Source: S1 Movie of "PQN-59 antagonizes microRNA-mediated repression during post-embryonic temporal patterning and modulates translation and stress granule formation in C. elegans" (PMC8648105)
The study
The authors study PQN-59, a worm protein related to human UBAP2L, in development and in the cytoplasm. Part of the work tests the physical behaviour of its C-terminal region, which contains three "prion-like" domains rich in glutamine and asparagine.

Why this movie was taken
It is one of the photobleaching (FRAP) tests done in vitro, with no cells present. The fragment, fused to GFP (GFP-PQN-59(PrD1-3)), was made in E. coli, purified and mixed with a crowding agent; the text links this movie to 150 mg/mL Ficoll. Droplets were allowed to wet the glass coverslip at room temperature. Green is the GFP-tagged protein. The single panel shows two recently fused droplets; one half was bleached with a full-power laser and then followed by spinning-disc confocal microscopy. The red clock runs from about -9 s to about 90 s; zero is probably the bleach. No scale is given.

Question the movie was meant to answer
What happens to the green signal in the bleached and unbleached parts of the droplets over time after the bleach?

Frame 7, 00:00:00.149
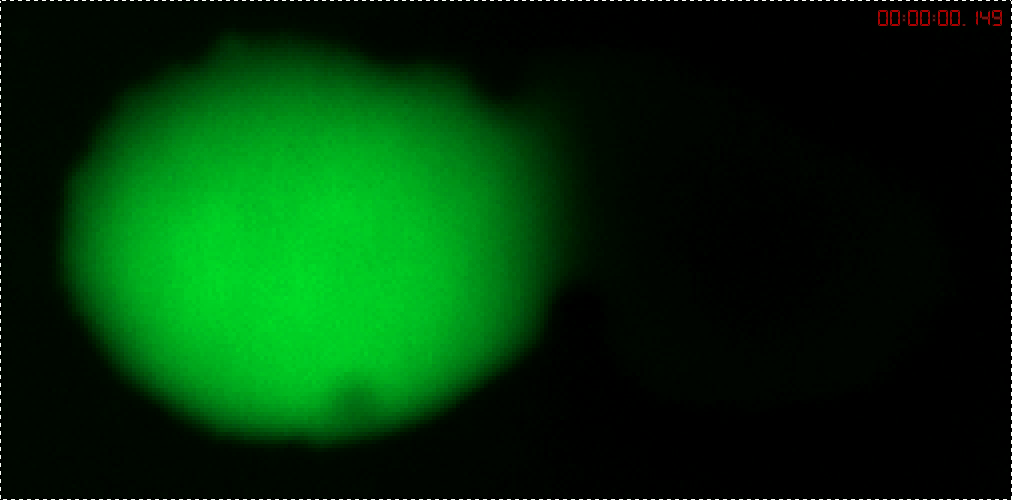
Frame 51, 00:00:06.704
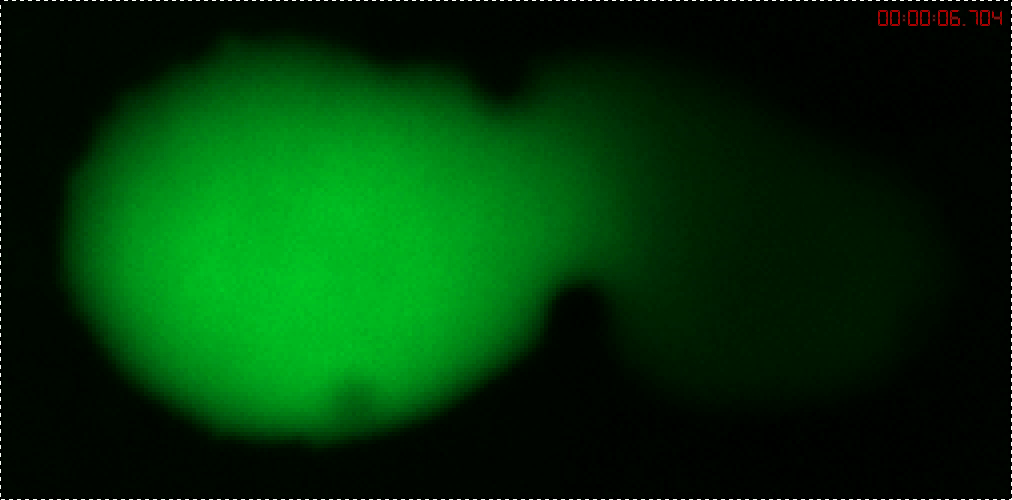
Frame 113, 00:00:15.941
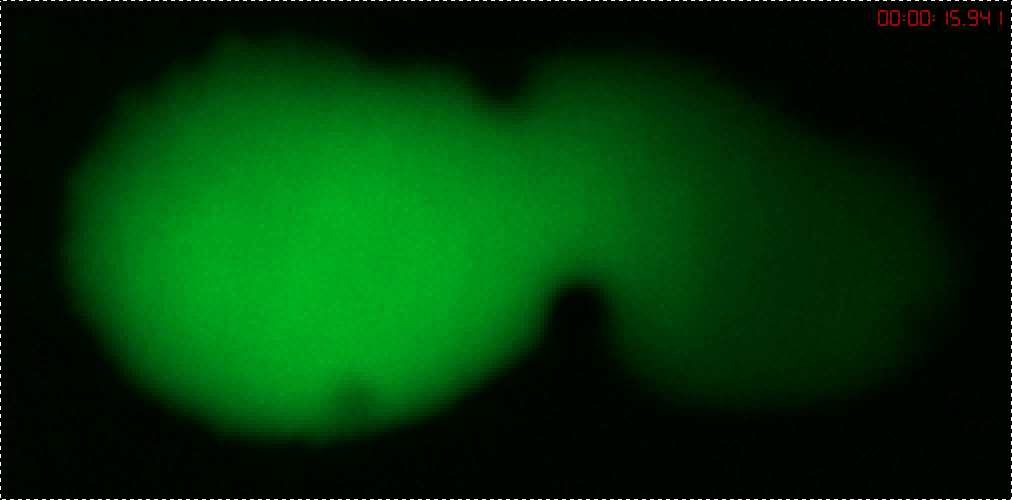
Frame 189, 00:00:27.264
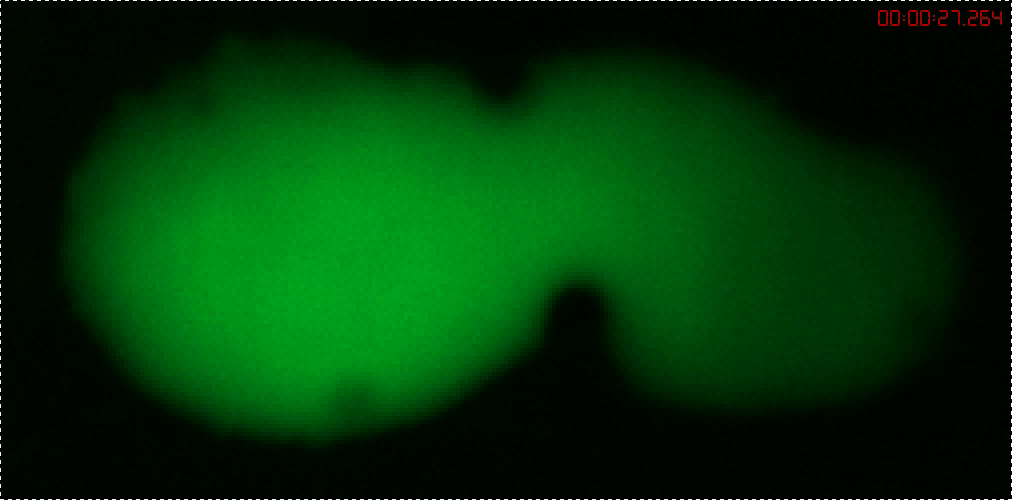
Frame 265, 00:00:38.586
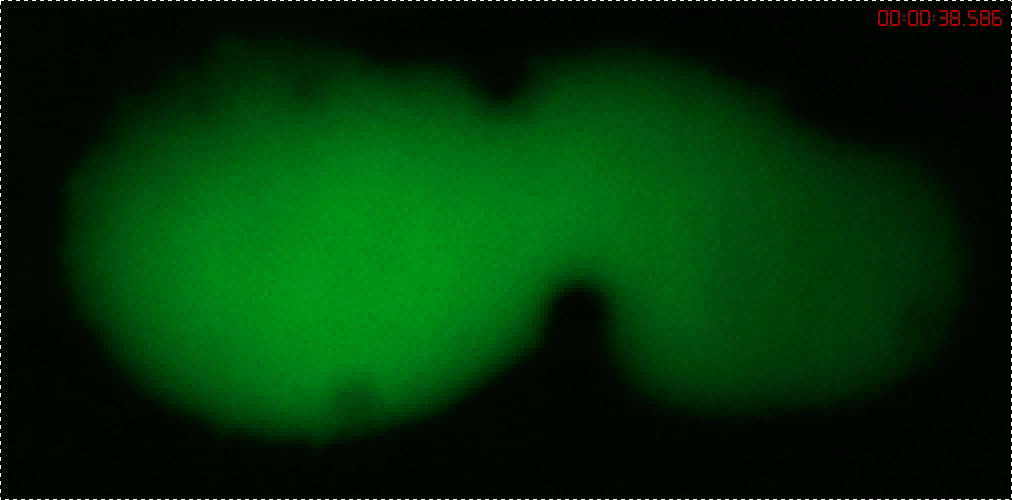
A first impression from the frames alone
Spreading over the glass is seen only in the bleached lobe, and only after the pulse. Seen: the outline is still in the pre-bleach frames. From about 12-16 s the far edge creeps outward, the straight upper flank becomes a low shoulder, and the advance almost stops by 40-50 s. The unbleached lobe's outline does not advance. The bleached lobe is too dark to show its edge in the first seconds, so the motion may start at the pulse. Inference: the full-power laser may have started or speeded wetting by local heating, by photochemical change of the protein, or by altering the glass. If so, the bleach is not a passive label, and recovery in this lobe includes flow. Alternatives are spontaneous wetting, too slow to detect in the short baseline, or joining with a thin film or neighbouring droplet outside the plane.

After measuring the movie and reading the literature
Bleached half of one protein droplet spreads outward
In the one droplet filmed, the half that a strong laser pulse had darkened crept outward over the glass during the next 40-50 seconds while the other half stayed almost still, but without an unpulsed droplet for comparison nobody can say whether the pulse caused it.

The cause cannot be tested here: there is one droplet, one pulse, 4 s of baseline and no unpulsed control. What follows is a confirmed motion with an open explanation.

A droplet of GFP-PQN-59(PrD1-3) on glass had one lobe bleached at full laser power. I measured brightness along lines crossing the outline and corrected each for how far the nearby fluid had recovered. By the end, 17 of 21 stretches of edge on the bleached lobe had moved out by more than 3 display pixels, against 1 of 26 on the unbleached lobe. The tip was still before the pulse, moved 16.6 px by 43 s and stopped; the lower tip and bottom edge crept on. The edge is not merely becoming visible again: outside the old tip the raw signal ended higher than before the bleach, although the lobe was almost three times dimmer, and a simulation of recovery without motion gave no advance. The first 5 s cannot be read.

Why it moved is close to even. For the pulse: the advance lies in the lit half, the notch between the lobes stayed fixed, and the solution around that half was bleached as well, so the glass just beyond the edge was probably lit. Bleaching is known to attach molecules to surfaces, which could free a pinned edge for good; heat would vanish too soon to drive 40 s of motion. Against it: the advance does not follow bleach depth within the lobe (rank correlation 0.04), four deeply bleached stretches of upper flank hardly moved, and the motion was fastest more than 10 s after the pulse. The unlit lobe was not perfectly still either: its upper-left rim drew in by about 4 px at middle brightness levels, mostly late. A recently fused, sticky droplet rearranging by chance explains much of this, and such droplets are known to pin and spread on glass. I put the pulse at about 45% and chance at about 43%.

The source paper says droplets were bleached after they had wetted the glass and uses the movie for internal flow and recovery; I found no mention of spreading. Fig 4 shows no edge-reaching pulse, and S2 Fig is in vivo. The nearest paper opened, PMC10586374, covers spreading and pinning without a laser; what is left as new is the one-sided timing, seen once. The effect on the recovery measurement is small, about 3% of the lobe's signal by my estimate. The cheap control is to pulse the glass alone, or half of many droplets at several powers, and follow the edge with a second dye.

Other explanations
1. Spontaneous wetting, stick-slip or rearrangement of the whole droplet, coinciding with the pulse (about 43%). For: recently fused droplets put on glass to wet; condensates on glass are known to pin and spread; the opposite, unlit upper-left rim drew in, as a slow shift of fluid would do; the advance tracks position (tip and bottom) rather than bleach depth. Against: still for 4 s, then up to 0.5 px/s at the tip; the left rim changed mainly after 20 s and went on after the tip had stopped.
2. Joining an out-of-plane film or neighbour (about 5%). Against: smooth advance along several edges; no neighbour seen at gain 6.
3. Focus tilt or stage shift (about 4%). For: a 1-2 px jump at the pulse; left rim fading. Against: notch and left bottom stay within about 2 px while the tip moves 16 px.
4. Apparent motion from recovery or display scaling (below 1% for the late frames). Excluded by raw counts, simulation and five brightness levels; not excluded for the first 5 s.
5. Protein deposited on the lit glass without flow (about 3%). Against: a moving, droplet-like edge.

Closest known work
NEAREST OPENED: PMC10586374 (passages): low-tension condensate droplets wet, spread and pin on glass. Same: spreading and pinning. Left as new: one-sided spreading that follows a FRAP pulse, seen once.
PMC10805099 (opened, passages): laser-assisted protein adsorption by photobleaching. Same: bleaching alters a surface. Differs: no condensate, no wetting.
PMC13183982 (opened, passages): UV crosslinking changes condensate surface tension, stiffness and fusion. Differs: UV on DNA, no local spreading described.
PMC11145189 (opened, passages): passivation against condensate spreading and adhesion, with FRAP. Differs: not pulse-driven.
PMC9758202 (opened, passages): half-bleach FRAP of condensates on passivated glass; passages read report no shape change.
PMC10383034 (abstract only): a laser forms and moves a sessile droplet on a light-absorbing surface; different liquid and mechanism.
PMC8645233 (abstract only): PQN-59 in stress granules; not about wetting.

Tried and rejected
Simple half-height edge tracking exaggerates the first seconds; replaced by recovery-corrected profiles. One landmark registration failed on a library argument; its replacement is biased by brightness gradients (the notch appears to jump 8 px and the left lobe to drift 5 px by the end), so it is not used as evidence. The first simulation under-recovered; repeated with faster diffusion. A dose relation between bleach depth and advance was tested and not found. That flow carries much of the recovery is not supported: the gained rim (about 7,900 px2, 8% of the lobe's area) at about 25 counts holds roughly 3% of the lobe's signal (my estimate). Ten searches of titles and abstracts found no FRAP-induced wetting.

